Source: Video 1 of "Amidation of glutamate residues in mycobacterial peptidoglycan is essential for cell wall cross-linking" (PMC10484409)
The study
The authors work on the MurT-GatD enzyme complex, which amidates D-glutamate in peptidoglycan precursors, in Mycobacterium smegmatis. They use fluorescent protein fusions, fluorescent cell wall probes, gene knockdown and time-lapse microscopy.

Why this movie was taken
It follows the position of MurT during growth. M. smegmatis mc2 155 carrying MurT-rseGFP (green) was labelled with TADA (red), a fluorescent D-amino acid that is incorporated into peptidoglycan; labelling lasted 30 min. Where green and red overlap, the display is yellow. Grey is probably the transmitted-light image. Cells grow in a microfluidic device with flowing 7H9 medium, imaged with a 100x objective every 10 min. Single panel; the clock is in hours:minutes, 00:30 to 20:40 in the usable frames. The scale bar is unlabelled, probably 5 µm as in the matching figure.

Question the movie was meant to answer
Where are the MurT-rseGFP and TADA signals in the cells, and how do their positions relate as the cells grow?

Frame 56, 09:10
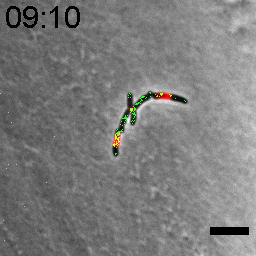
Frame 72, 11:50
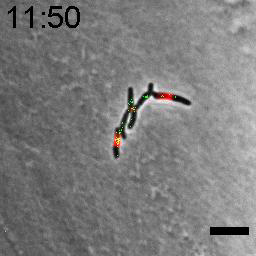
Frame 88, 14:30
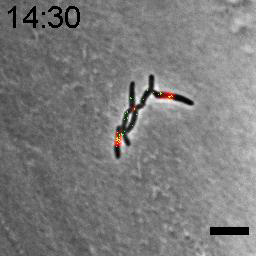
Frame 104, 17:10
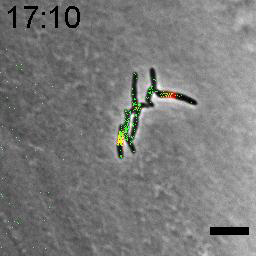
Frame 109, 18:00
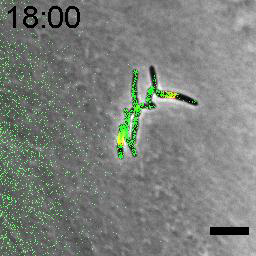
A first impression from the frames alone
Slow growth belongs to the whole outer cell: both of its poles are quiet, and it does not visibly divide for about 10 h while inner cells continue. Seen: the first division makes a long arm on each daughter. The second division (nubs at about 10:00-10:30) makes a long arm only on the inner sister at each site. The outer sister's end at the same site stays a blunt stub, and its outer tip slows to roughly 0.1-0.2 µm in 2-3 h (if the bar is 5 µm). Neither outer cell shows a new bend or arm by 20:40, whereas inner cells extend long arms and produce new corners from about 15:50. Established: in M. smegmatis the old-pole sister usually elongates faster. Inference: these cells reverse that bias, and because the outer sister's youngest pole is quiet too, ageing of the old pole alone is a poor explanation. A lineage-level slowdown fits better. Candidate causes are damage or TADA-linked photodamage inherited with the marked wall, the MurT fusion, or a local physical limit. Only two outer cells are available, but they behave alike.

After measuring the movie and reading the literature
Outer cells of a mycobacterial microcolony nearly stop growing
In one small colony of mycobacteria carrying a tagged wall enzyme, both outermost cells almost stopped lengthening and did not visibly divide for about 11 hours while the inner cells kept growing and changing shape, but the cause, and whether one end or the whole cell fails first, is not resolved.

What could not be tested comes first. The movie has no septum marker, no lineage count beyond one ancestor, no strain without the fusion under the same light, and no light-dose series. The cause is therefore untested, and so is the question of whether one pole or the whole cell fails first.

Mycobacteria lengthen at their ends. An old pole normally grows fast; a new one waits about three hours (PMC6978421). A cell that keeps an old pole should do at least as well as its sister. In this colony, 2 of 2 such cells do not. After correcting about 12 pixels of drift, the right old tip fell from 486 to about 60 nm/h and the left from 365 to near zero. Their younger ends barely moved (left, measured) or formed no arm (right, by eye), and neither cell visibly divided by frame 125. Both inner cells made new corners by about frames 88-97. A hidden septum is not excluded.

The contrast is real but not perfect. One inner arm grew linearly at 220-440 nm/h and another at roughly 380. A third halved from 495 to about 238 nm/h, and the fourth managed only about 160 while visible.

The reader argued for a slowdown of the whole outer lineage. The right old tip was declining before the outer cell separated, which favours the pole; the left tip first sped up, then dropped around division, which favours the cell. I cannot choose. Ageing of the old pole alone remains a poor account, because the new pole stays idle far beyond its usual lag.

Other movies limit the claim. Video_3, TADA-labelled and without the fusion, has fast old tips and dividing outer cells, so TADA alone is unlikely. Video_2, the same strain, has slow outer tips but an almost static inner cell too. Video_7, apparently the knockdown, is slow throughout; its old tips never stall, the lower one ends faster than it began, and one of two outer cells divides. Outer tips in Video_8 also keep growing slowly. A MurT-GatD cause is thus weakened; photodamage or a poor run is as likely.

The paper shows this colony in Fig 2C for localization only and measures old-pole speed only in the knockdown (Fig 3). Weak old-pole growth is already known for lamA deletion and wag31 K20A. What is left is two related cells: a caution that the cells used to illustrate side-wall MurT after about 10 h were nearly non-growing. Pole-by-pole lineages with and without the fusion, at several light doses and with a membrane dye, would decide.

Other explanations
The first two concern where the slowdown sits; the others concern cause and may overlap.
1. Lineage- or cell-level slowdown (reader's view; about 40%). For: both ends quiet, no division, left tip drops around division. Against: right tip already declines before the outer cell is visibly separate.
2. Old-pole failure first, then delayed new-pole start (about 35%). For: right tip's smooth decline. Against: left tip's rise then drop; septum time unknown.
3. TADA or labelled wall alone (about 5%). Against: Video_3 outer cells carry bright TADA and grow at about 380-760 nm/h between frames 24 and 60.
4. Photodamage or a poor run (about 45% as cause). For: clearest only in one GFP-imaged colony; parts made later grow. No light-dose data.
5. MurT-rseGFP as a partial MurT-GatD defect (about 15% as cause). For: the knockdown lowers old-pole speed (Fig 3J). Against: in Video_7 lower outer tip about 110 and inner arm about 170 nm/h, no stall, one outer division.
6. Physical limit (under 5%): right tip lies in open space.
7. Drift or display artefact (under 3%): registered; inner arms seen growing by the same measure.

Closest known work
Nearest: PMC9678360 (opened, passages): without lamA, old poles grow less and new poles more. Same direction; differs because those cells grow at a normal rate and no outer-cell arrest is described in what I read.
PMC6978421 (opened, passages): normal M. smegmatis; new pole lags 2.9 h at 0.15 µm/h, then 0.61 µm/h. Here the outer new pole waits far longer and old poles fade.
PMC9836265 (opened, passages): PlrA-depleted V-snapping cells often have old poles dimmer by HADA; staining, not lineage growth.
PMC9878328 (opened, passages): wag31 K20A is defective mainly at the old pole.
PMC10484409 (source): MurT-GatD knockdown lowers old-pole speed; no lineage comparison.
Left as new: only that two outer cells of one MurT-rseGFP colony nearly stop, both ends quiet, while inner cells continue.

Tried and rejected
First version of this report said both old tips decline smoothly before division with no step: withdrawn, true for 1 of 2. Unregistered tips: rejected for drift. Mask area and skeleton after about frame 105: unreliable. One script printed nothing, rerun. Automatic band-to-tip tracing in the main movie is coarse (14-135 nm/h by window); only a drift-free cross-check. Video_3 rates after frame 60 may cross a division; not used. Widths near resolution; not claimed. MurT-rseGFP intensity not used because background and scaling change. A phototoxicity search found nothing usable.

